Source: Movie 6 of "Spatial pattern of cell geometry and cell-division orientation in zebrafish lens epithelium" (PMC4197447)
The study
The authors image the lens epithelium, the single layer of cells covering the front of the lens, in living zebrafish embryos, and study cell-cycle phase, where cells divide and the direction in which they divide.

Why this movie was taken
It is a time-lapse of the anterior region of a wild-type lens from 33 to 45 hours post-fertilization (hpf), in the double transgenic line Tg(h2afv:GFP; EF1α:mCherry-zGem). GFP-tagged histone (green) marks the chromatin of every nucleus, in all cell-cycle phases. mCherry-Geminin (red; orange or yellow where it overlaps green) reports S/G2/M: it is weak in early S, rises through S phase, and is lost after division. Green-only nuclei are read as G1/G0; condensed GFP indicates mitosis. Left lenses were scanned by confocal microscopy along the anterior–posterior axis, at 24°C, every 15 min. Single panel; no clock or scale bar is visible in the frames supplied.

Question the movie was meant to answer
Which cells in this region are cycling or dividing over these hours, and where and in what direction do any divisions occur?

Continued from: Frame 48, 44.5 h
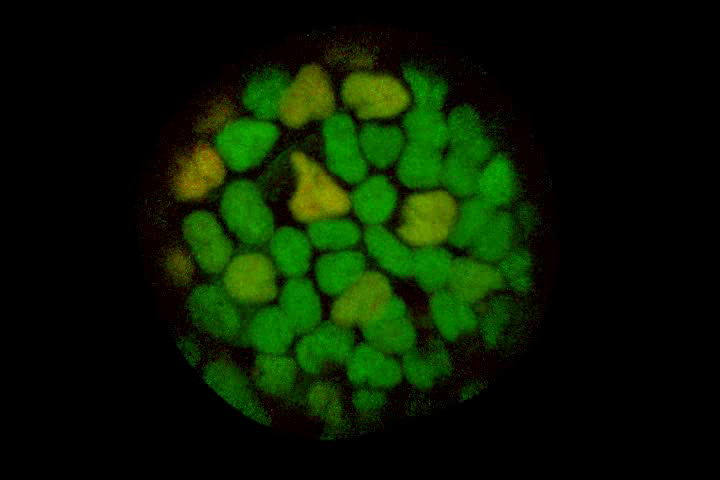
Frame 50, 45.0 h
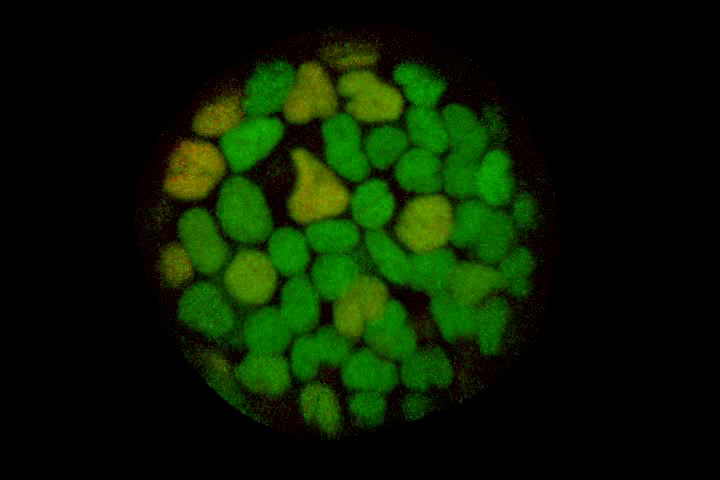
No cell divides in this last half hour; the cycling cells remain in S/G2 and their nuclei keep changing shape. The mottled, notched nucleus becomes round and even again without losing Geminin, so the very early prophase I allowed at 44.5 h is unlikely. A marginal Geminin-positive nucleus develops a deep notch, and one near the later death site becomes cleft, but both keep Geminin and uncondensed chromatin, as expected for folding. Lateral marginal Geminin-positive nuclei appear clearer, though their histone sharpens too, so depth probably explains most of that gain.

The dim body beside the triangular nucleus nearly vanishes; clearance and a deeper view both fit. The pocket at the later death site remains open.

Over the movie, cells near the centre and toward the margin both enter or pass through S/G2, so the anterior epithelium is not yet quiescent. Two divisions could be scored, on different axes, too few to establish a preferred direction, and a third mitosis at the far margin was probable but not scorable. At least three cells probably died, two almost together near 34 h and one near 40.3 h.

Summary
The lens epithelium renews the fibre mass by dividing, and its cells rearrange to fill gaps. At 33.0 h most anterior cells lack detectable Geminin (G1/G0), while a few are in S/G2. From 33.7 to 34.5 h two nuclei on opposite sides of the centre break into unequal bodies, probably by apoptosis, with a possible third near the margin; most debris fades by 36 h and the gap at one site narrows within an hour. A Geminin-positive cell at the far margin probably completes mitosis at 33.7–34.2 h. The lower of two lateral Geminin-positive neighbours enters mitosis by 37.2 h and is in anaphase by 37.7 h. The upper one follows at 39.9 h, with anaphase by 40.6 h. Daughters keep a weak Geminin tint for roughly 45 minutes, then lose it as they probably enter G1. Another death begins by 40.3 h, beside the first site; its debris fades, but its pocket is still open at 45.0 h. Meanwhile Geminin rises in other nuclei, including the initially bean-shaped one near the centre (from about 34.5 to 40 h, then level). By 45.0 h more nuclei in view are Geminin-positive than at the start, although changes of depth contribute to that count.

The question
The movie answers it partly. Cycling is shown well: Geminin rises in epithelial nuclei both near the centre and toward the margin (36.4, 40.8 and 45.0 h) while Geminin-negative neighbours stay flat, so the central epithelium is not wholly quiescent. The very strong pair at 33.0 h is not good evidence for this: it vanishes together with the deeper margin, and a companion scan shows such nuclei in the fibre mass beneath. Two divisions can be scored, both a little over halfway from the centre to the edge of the imaged cap, which need not be the lens equator. The first runs roughly parallel to that edge (37.2–37.9 h, about 80° from the centre-to-margin line), the second close to the centre-to-margin line (39.9–40.8 h, about 10° from it). Two axes cannot establish a preferred direction. Depth shifts, and divisions outside the imaged depth or completed between frames, mean that events could be missed.

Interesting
At least three nuclei probably die in a wild-type epithelium, two of them within about half an hour near the start and the third beside the first site. Near-synchrony hints at a shared trigger, such as phototoxicity or handling; developmental apoptosis also occurs when the lens detaches, but earlier, at 24–26 hpf [PMC1183199]. The intact nucleus touching one corpse later gains Geminin, as does a nucleus bordering the last site. This could be compensatory proliferation, but with so few cells coincidence is as likely. I am fairly confident of death and unsure of its cause or the link. Caspase-3 staining in unimaged siblings, and single-cell ablation followed by Geminin imaging, would test both.

Several Geminin-positive nuclei fold and smooth again without dividing; the cleft nucleus of 40.8 h is round by 43.3 h. In a companion movie of this line, a lens nucleus also folds and smooths before it reaches metaphase, so folding need not signal either mitosis or death. Crowding or actomyosin forces may deform them. Membrane and lamin labels with myosin inhibition could help.

The initially bean-shaped nucleus stays Geminin-positive for over eight hours without mitosis, with its signal level from about 40 h and slightly lower at the end, suggesting a long S phase or a G2 pause; reporter bleaching could hide a further rise. I am moderately confident of the duration. An EdU pulse or PCNA reporter would separate these.

